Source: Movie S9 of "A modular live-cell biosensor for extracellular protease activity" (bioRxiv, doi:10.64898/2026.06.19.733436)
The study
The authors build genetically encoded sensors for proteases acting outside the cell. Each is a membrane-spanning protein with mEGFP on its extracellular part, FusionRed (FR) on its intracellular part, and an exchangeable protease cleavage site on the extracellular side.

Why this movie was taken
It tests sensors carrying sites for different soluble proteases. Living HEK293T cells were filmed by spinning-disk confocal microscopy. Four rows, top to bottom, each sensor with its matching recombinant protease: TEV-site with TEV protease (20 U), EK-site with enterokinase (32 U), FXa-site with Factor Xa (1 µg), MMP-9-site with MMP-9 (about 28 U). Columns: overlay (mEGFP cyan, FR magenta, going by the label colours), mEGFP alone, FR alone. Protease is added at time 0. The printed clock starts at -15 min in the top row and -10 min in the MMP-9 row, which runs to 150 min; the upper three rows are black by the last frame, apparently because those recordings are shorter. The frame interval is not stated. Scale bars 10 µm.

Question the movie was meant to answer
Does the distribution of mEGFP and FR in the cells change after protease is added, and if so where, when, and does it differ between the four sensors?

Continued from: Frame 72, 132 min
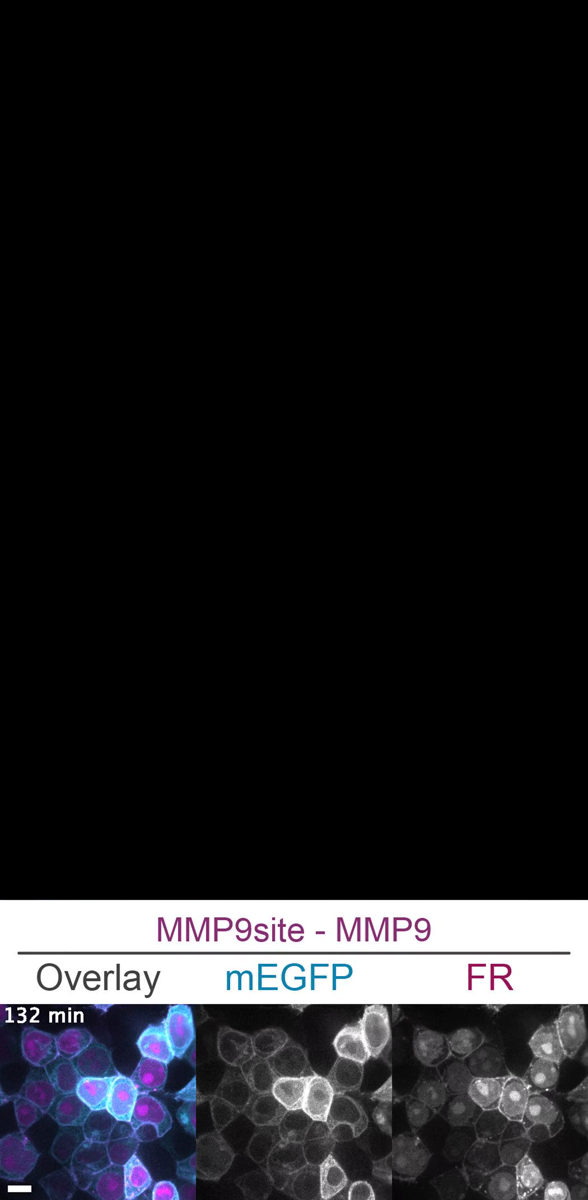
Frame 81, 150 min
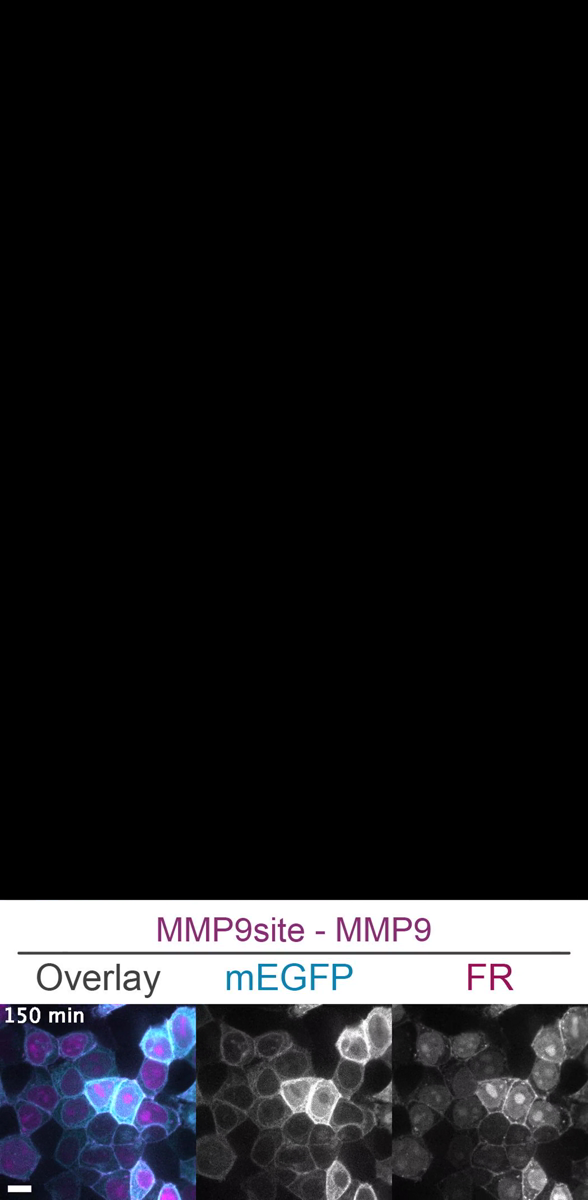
The MMP-9 cells finish the recording still partly converted, with no renewed burst of tail release between 132 and 150 min. FR stays concentrated in nuclei and nucleolus-like bodies but slips by several percent more, so the freed tail is probably lost faster than it is replaced, though bleaching or focus could contribute. mEGFP still marks the contacts of strong expressers and the thinner borders of weak ones, with only small ups and downs. Delivery of new sensor probably keeps pace with slow cutting, or MMP-9 activity has fallen. Telling these apart would take fresh enzyme or a block of export.

The cells keep remodelling: one of the strong central pair draws out a pointed corner, and a strong expresser lower in the colony changes from triangular to rounder. The persisting sensor therefore sits on living cells that still change shape.

Across the movie, all four sensors move FR from borders to nuclei. TEV, EK and FXa sensors nearly clear the borders within about 30 min, whereas MMP-9 cells lose part of their border signal, mostly within the first hour, and never clear it. Without matched enzyme activity or no-protease controls here, that difference cannot be assigned to the site alone.

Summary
The HEK293T cells carry a membrane-spanning sensor that works like a synthetic Notch-type receptor. Extracellular cutting probably releases the mEGFP ectodomain, then γ-secretase frees the FR tail, which enters the nucleus. Neither γ-secretase nor mEGFP in the medium is seen here, but in companion recordings of the TEV sensor, γ-secretase inhibitors keep FR at the borders after mEGFP leaves.

Before protease (-15 to -3 min), mEGFP and FR share the cell borders, with further mEGFP around nuclei. After addition, EK and FXa cells show faint nuclear FR by 3 min and TEV cells clearly by about 6 min; nuclei dominate by 12-21 min. Borders are nearly cleared of both markers by 30 min. The cells stay converted to 135 min, with mEGFP confined mainly to ER-like networks and nuclear envelopes, probably sensor not yet exported. Nuclear FR meanwhile falls by roughly a fifth to a third, probably slow turnover of the tail with some bleaching possible.

MMP-9 cells respond slowly and partially. Nuclear FR is faint at 8-10 min, rises until about 60 min, holds to about 100 min and then slips. Borders fade mainly in the first hour but keep sensor to 150 min, probably because delivery balances cutting or the enzyme weakens. A one-step mEGFP brightening at 86-88 min is an imaging or display change.

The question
Yes, both markers redistribute after protease, and the movie shows this clearly. FR moves from borders to nuclei and nucleolus-like bodies, while mEGFP leaves the borders but stays in internal membranes. Comparing -15 with 30 min shows near-complete conversion for TEV, EK and FXa sensors; the 120 min frame shows it persists. MMP-9 cells differ: 20, 60 and 150 min show slower, incomplete conversion. EK may respond first, at 0 min, but a focal shift makes that uncertain; a similar flash at addition appears in a site-less control of the same study.

The movie only partly explains the differences. Enzyme activities are unmatched, and this movie has no no-protease, inhibitor or mismatched-protease panels. Companion recordings supply some for the TEV sensor: buffer alone, or TEV protease on a site-less sensor, leaves FR at the borders. Specificity of the other three and site-dependent rates remain open.

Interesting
1. Freed FR concentrates in nucleolus-like bodies in all four rows. In companion recordings, the first sensor version without an added NLS leaves nuclei largely dark, while NLS versions fill nuclei and brighten such bodies. The NLS's basic residues may therefore also bind nucleolar RNA or protein, as basic clusters do in ribosomal protein L22 (PMC2668802). The pattern is clear; the nucleolar cause is a guess. Test with a nucleolar marker and NLS variants.

2. MMP-9 borders in weak expressers look FR-rich at -10 min but relatively mEGFP-rich at 150 min. Part of this is the mEGFP brightening step at 86-88 min, but a smaller shift remains after allowing for it. Older sensor may have been replaced by new molecules whose slower-maturing FR is still dark, which would favour continued delivery over lost enzyme activity. Confidence is low, since FR bleaching or mEGFP from nearby ER could contribute. Block export or synthesis, and add fresh MMP-9.

3. EK cells lose border mEGFP while FR borders remain sharp, suggesting a short-lived membrane stub between two cuts. For the TEV sensor, the inhibitor recordings support this directly, holding FR at the border without mEGFP. Confidence is fairly high for EK by analogy. The same inhibitors with enterokinase, and blots for the stub, would settle it.

